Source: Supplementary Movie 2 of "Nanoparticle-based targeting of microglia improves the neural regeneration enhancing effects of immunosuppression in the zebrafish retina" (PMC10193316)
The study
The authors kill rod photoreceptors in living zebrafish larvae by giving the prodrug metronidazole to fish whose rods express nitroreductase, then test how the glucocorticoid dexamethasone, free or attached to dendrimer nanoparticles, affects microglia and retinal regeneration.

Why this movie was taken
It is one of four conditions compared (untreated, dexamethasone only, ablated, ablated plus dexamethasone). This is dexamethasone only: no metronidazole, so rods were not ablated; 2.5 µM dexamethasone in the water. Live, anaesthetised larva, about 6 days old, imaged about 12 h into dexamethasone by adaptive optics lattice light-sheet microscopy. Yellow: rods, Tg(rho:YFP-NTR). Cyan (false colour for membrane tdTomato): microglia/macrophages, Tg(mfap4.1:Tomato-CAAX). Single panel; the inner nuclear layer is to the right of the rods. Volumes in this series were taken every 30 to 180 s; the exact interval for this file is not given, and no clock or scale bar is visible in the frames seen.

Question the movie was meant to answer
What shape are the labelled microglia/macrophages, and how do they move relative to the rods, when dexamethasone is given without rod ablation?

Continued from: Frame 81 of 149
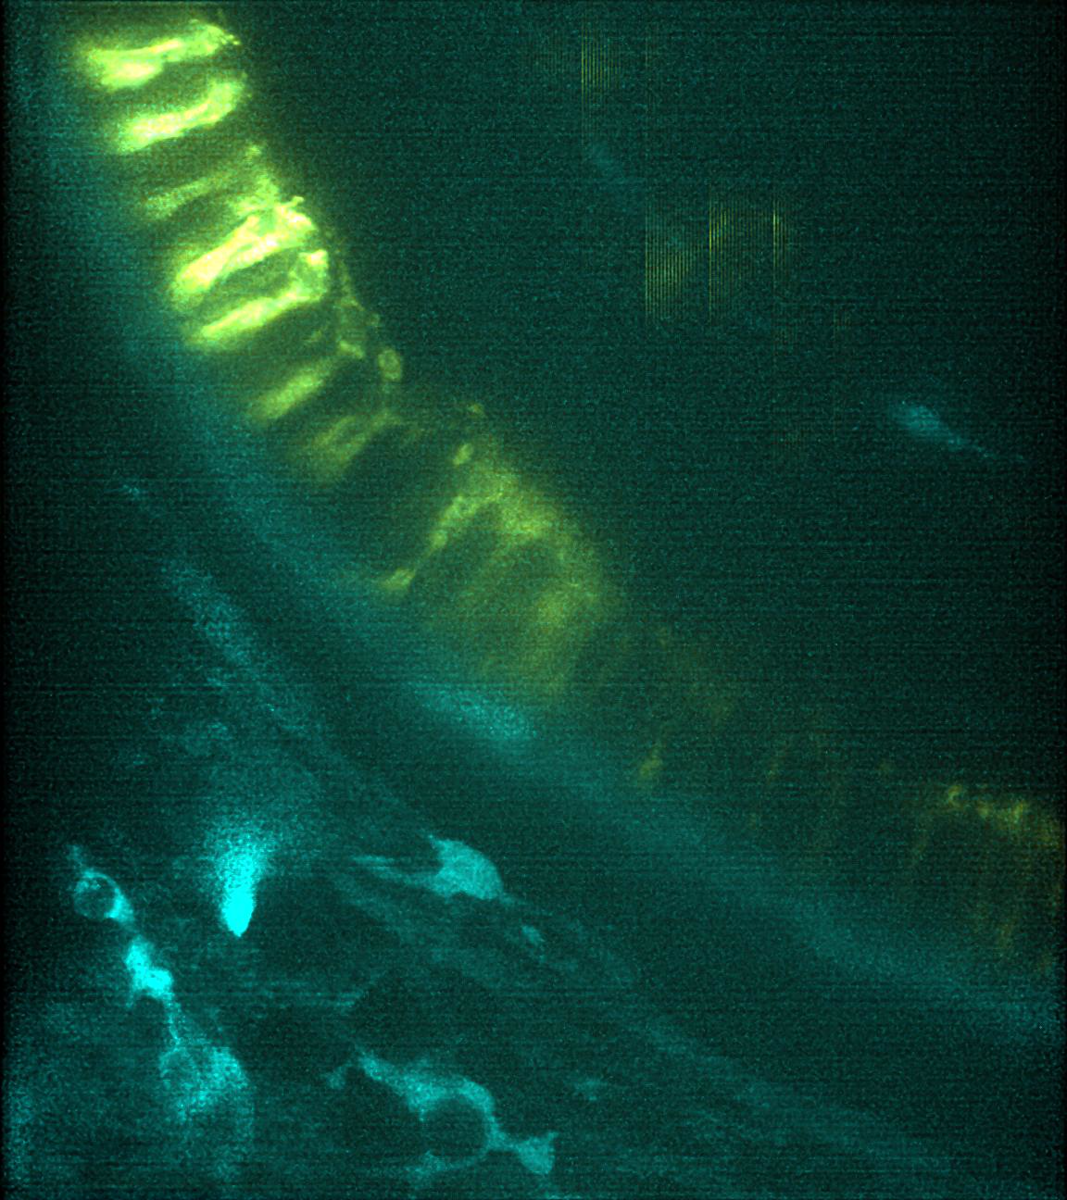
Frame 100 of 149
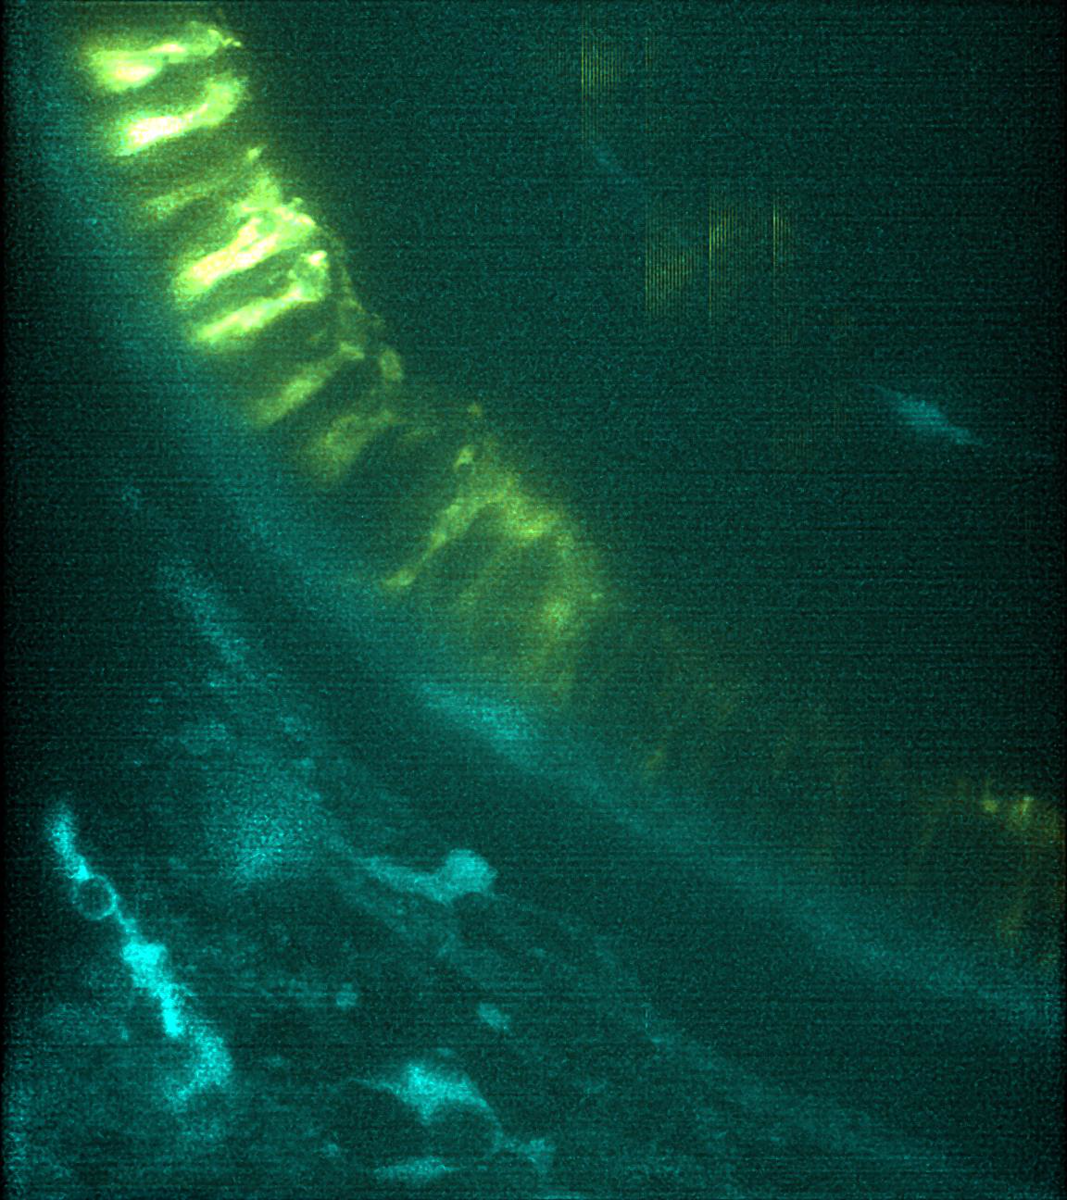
The long-process phagocyte is pushing past the round compartment that had sat at its tip. A new protrusion grows beyond the ring, brightening and lengthening before thinning slightly, while the thread on the base side refills into a thick, knobbly shaft. The ring itself scarcely moves or changes size, so cell material is probably flowing around a stable vacuole or wrapped object. This supports a held compartment over a closing cup and shows it does not block protrusion.

The phagocyte along the eye's edge has lost its front process, and its forward end is now a rounded knob. Its trailing side consolidates into one thicker arm while the body hardly advances, so the pause persists and polarity may be reversing.

The compact neighbour dissolves gradually into haze, more likely withdrawing in depth than dying. In the two-sphere cell the smaller sphere stands out again as a full dome around frames 84–90, at about its original size, then blurs. It had therefore probably slipped out of focus earlier, and had not shrunk. The cell also draws its outer arm into a brighter body, and its large rim is again partial.

The inner spindle regains a short rod-facing end without clear travel. The rods remain intact, with no phagocyte contact.

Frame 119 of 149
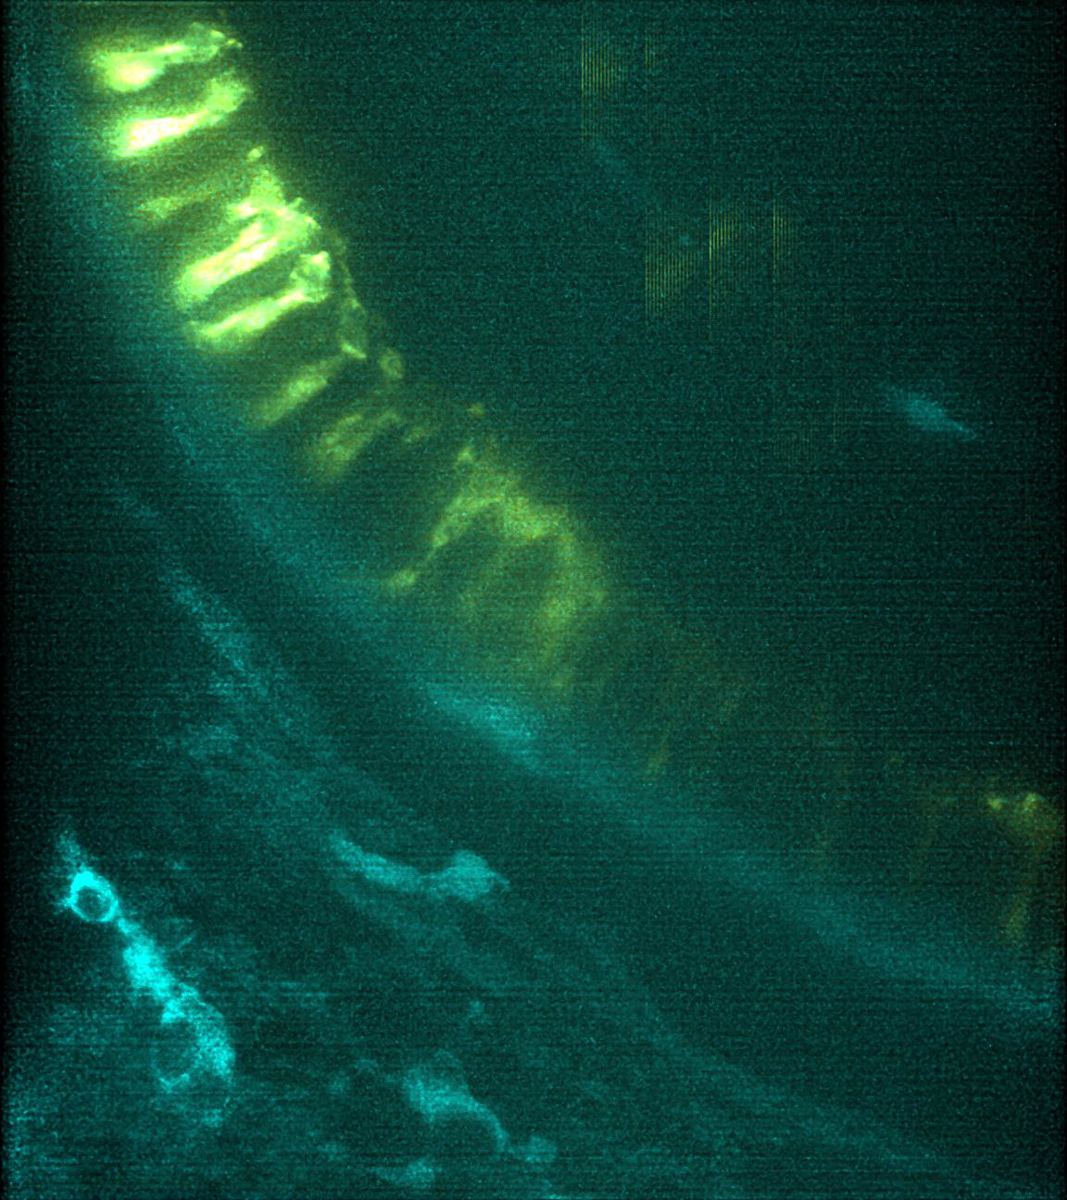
The long-process phagocyte withdraws the protrusion it had pushed past its round compartment, and rounded spaces show more clearly at the opposite end. The extension beyond the ring broadens, then fades to a small tuft as membrane gathers around the ring, whose diameter barely changes. That again favours a stable vacuole or wrapped object, with the outgrowth a temporary probe. Midway along the shaft, a side arm appears briefly, returns longer with a knobbed tip, then retracts, in keeping with rapid actin turnover. At the base, where a rounded space was already visible in earlier frames, a hooked fold gives way to two stacked rims around frame 115, of which one large rim stays clear. Recurrence at the same spot suggests membrane repeatedly spreading around lasting unlabelled objects, or a change in depth exposing them, better than newly formed macropinosomes.

The phagocyte along the eye's edge stays paused, with only a brief spike at its knobbed end, so the suspected polarity reversal has not become travel. The compact neighbour's haze disappears. The two-sphere cell extends a thin arm that curves over a dark, rounded body about as large as its big sphere, then loses most of it. An unlabelled cell or body of that size outside the phagocyte makes a wrapped neighbour a plausible reading of the sphere. The inner spindle and rods hold their places, without contact.

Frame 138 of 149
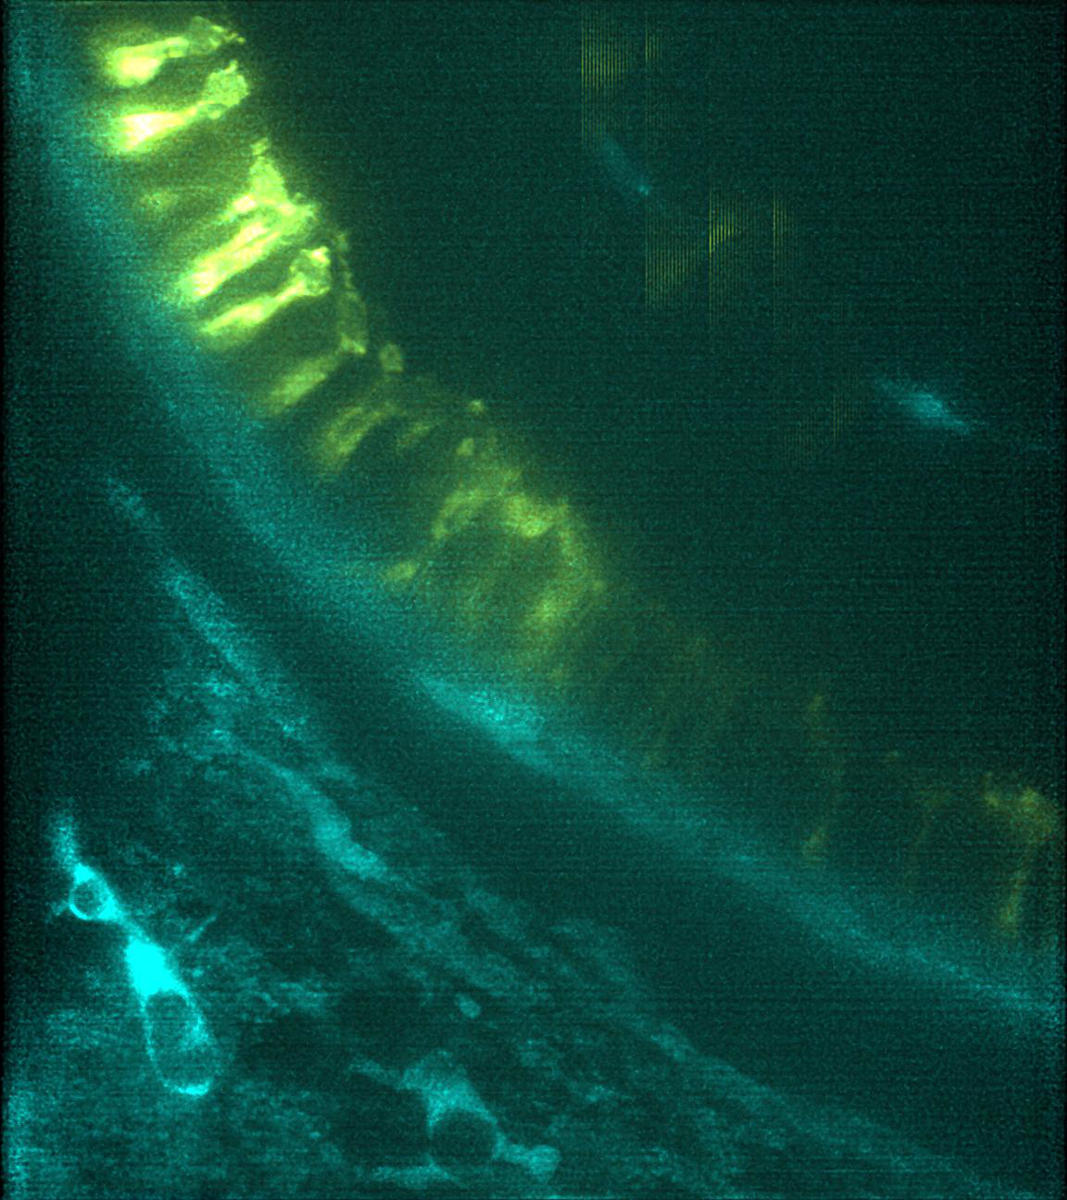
The phagocyte along the eye's edge has now reversed, turning the earlier suspected polarity switch into movement. Its knobbed former front thins and withdraws while a new process grows from the opposite end, back the way it came, and the thick body follows. Rear contraction probably now acts at the old front, so its long pause looks like repolarisation.

The long-process phagocyte repeatedly reshapes curved membranes at its base. They outline two stacked unlabelled spaces around frames 132–136, and then a smooth rim around one large, elongated space as the dividing membrane drops from view. Its mass gathers into a bright knot just above. This suggests wrapping of unlabelled objects, or large vacuoles, but sealing is unproven. At the other end the small ring persists, while a second loop beside it comes and goes several times and side arms extend and shorten, so compartments differ greatly in stability.

The two-sphere cell's large rim looks complete again, the second inner spindle is clearer and its companion shows a faint process away from the rods. These changes begin together at frame 129, when the whole field sharpens at once, so they report a clearer view and not a cell response. The rods remain intact and uncontacted.

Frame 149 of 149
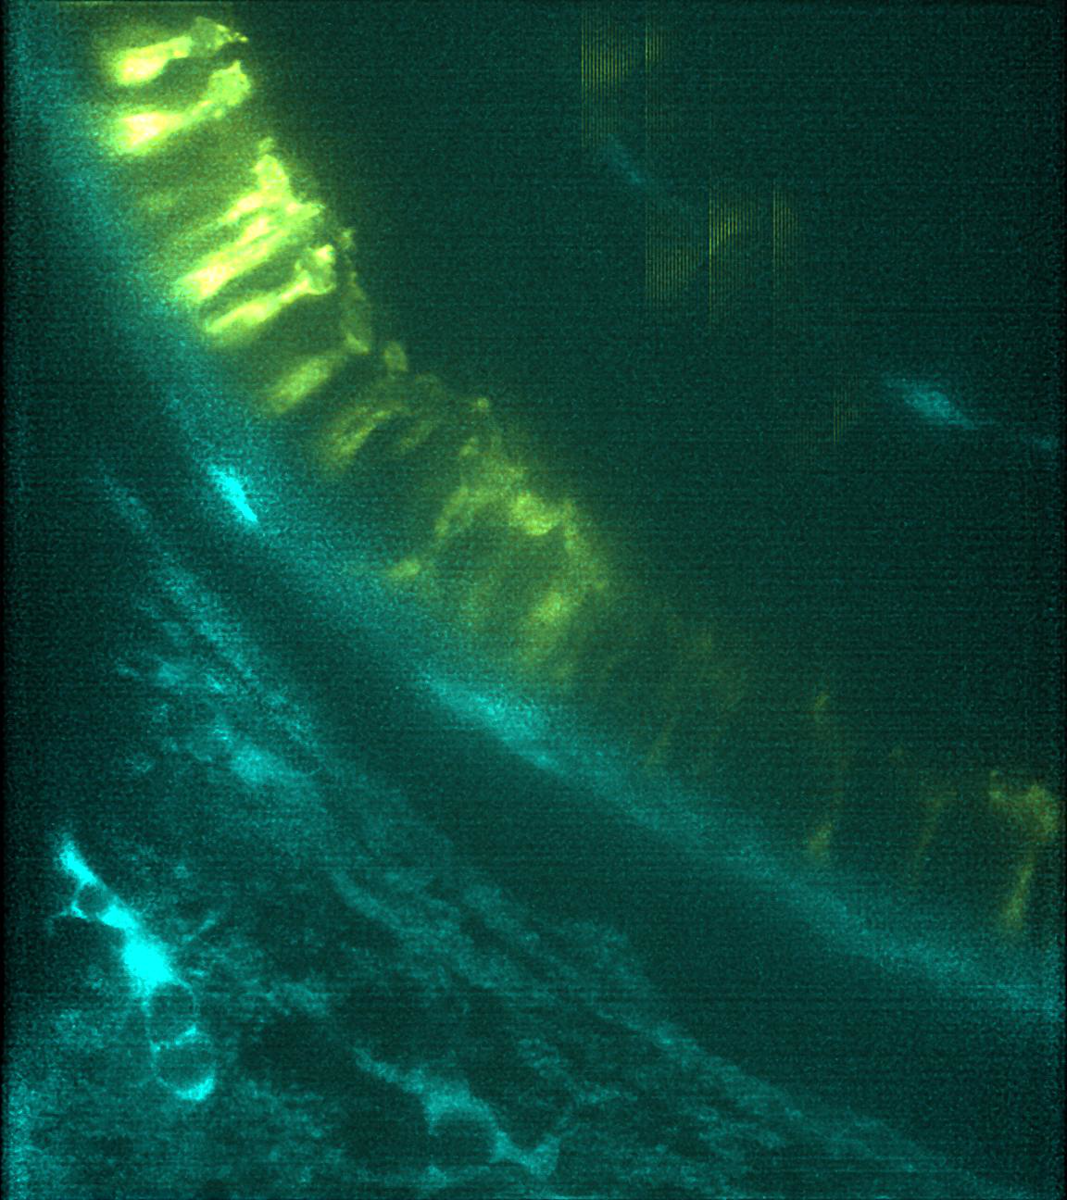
A new mfap4-positive cell, or part of one, arrives just beyond the rods' outer ends, closer to them than any clearly focused phagocyte seen so far on that side. It is absent at frame 145, a faint streak at 146, brightest at 147–148, and then narrows along the layer. Its speed suggests entry from another depth, perhaps by crawling or through a choroidal vessel. It does not visibly touch the rods, which stay intact, so this is no evidence of recruitment to injury.

The phagocyte along the eye's edge continues its reversed migration, and has now retraced more than half of its outward path. Its old front withdraws quickly and its body shortens to a compact, dimming patch, probably partly through depth. The speckles ahead of it belong to tissue texture that was already there, so no new leading processes can be claimed.

In the long-process cell, a membrane again crosses the large basal space, restoring the two rounded compartments seen shortly before. This return favours two neighbouring spaces viewed at a changing tilt or depth over a fresh division. The small ring persists, slightly smaller, as the far tip brightens. The two-sphere cell extends new thin arms, while the inner spindles hardly move. These outer phagocytes therefore remain motile in the presence of dexamethasone, without visible rod engulfment.

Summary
In this unablated retina, rods stay in place while mfap4-positive phagocytes outside it continually reshape. No clock is shown. If the series interval applies, the movie spans roughly 1.2 to 7.4 h. In frames 1–29, these cells, probably choroidal or periocular macrophages, extend and withdraw processes around mostly anchored bodies, probably through actin turnover. From about frame 36 the cell nearest the rods migrates along the eye's edge. It stops near frame 72, pauses for some 55 frames, then reverses from about frame 130 and retraces more than half of its path. The long-process cell moves its bulk to and fro. It holds a small round compartment from about frame 58 to the end, and rounded spaces show repeatedly at its base from about frame 51. The two-sphere cell keeps its large sphere, and its smaller one blurs and returns. On the inner nuclear layer side, two slender spindles, probably retinal microglia, stay sparsely branched. One shifts inward relative to the rods between about frames 14 and 60, then holds its place. A bright mfap4-positive profile appears near the rods' outer ends at frame 146. The rods show no wholesale loss. The whole field sharpens at frame 129, so rims and faint processes that become clear there are not new events.

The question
The movie answers partly. The phagocytes outside the retina range from branched to elongated, compact or vacuolated. They probe locally, and one travels parallel to the rods, then back (about frames 36–72 and 130–149), so they remain motile under dexamethasone. The inner cells, more likely to be retinal microglia, are slender spindles with little or no branching (frames 1, 29, 67, 149). The clearer one ends farther inward, by about half its length or more beyond the rods' drift. Its companion drifts with the rods up to about frame 67, so sideways drift does not explain this shift. The shift ends about when the tissue settles, however, so a tilted cell sliding through the focal plane remains possible. No rod contact or engulfment is visible, including at frame 149. In Supplementary Movie 1, probably the untreated fish, the clearest inner cell is more branched and reshapes its arms. With one fish here, few retinal cells and no timescale, the movie cannot show what dexamethasone changed.

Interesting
1. The long-process cell keeps a small ring from about frame 58 to 149 while its cytoplasm moves past it, and separately outlines larger basal spaces, one or two at a time. The ring could be a long-lived vacuole or a wrapped neighbour. Dark rounded bodies about as large as the other cell's big sphere lie nearby in the tissue, which makes wrapping plausible there. The ring's persistence is clear, its identity uncertain. Fluorescent dextran, a PI3P or Lamp1 reporter and full volumes would distinguish these.

2. The edge-migrating cell pauses for tens of frames before reversing. It may repolarise at a barrier or when a guidance cue changes. I am fairly confident of the reversal, but not its cause. Imaging actin and myosin reporters alongside labelled vessels and matrix would test this, with untreated fish showing whether dexamethasone matters.

3. A bright mfap4-positive profile appears abruptly beside the outer retina, between frames 145 and 147. It could be a cell crawling in from another depth, or one carried in or leaving a choroidal vessel. Its appearance is clear, its route unknown. Faster volumes with a labelled endothelium, or photoconversion of outer macrophages, would trace its origin.

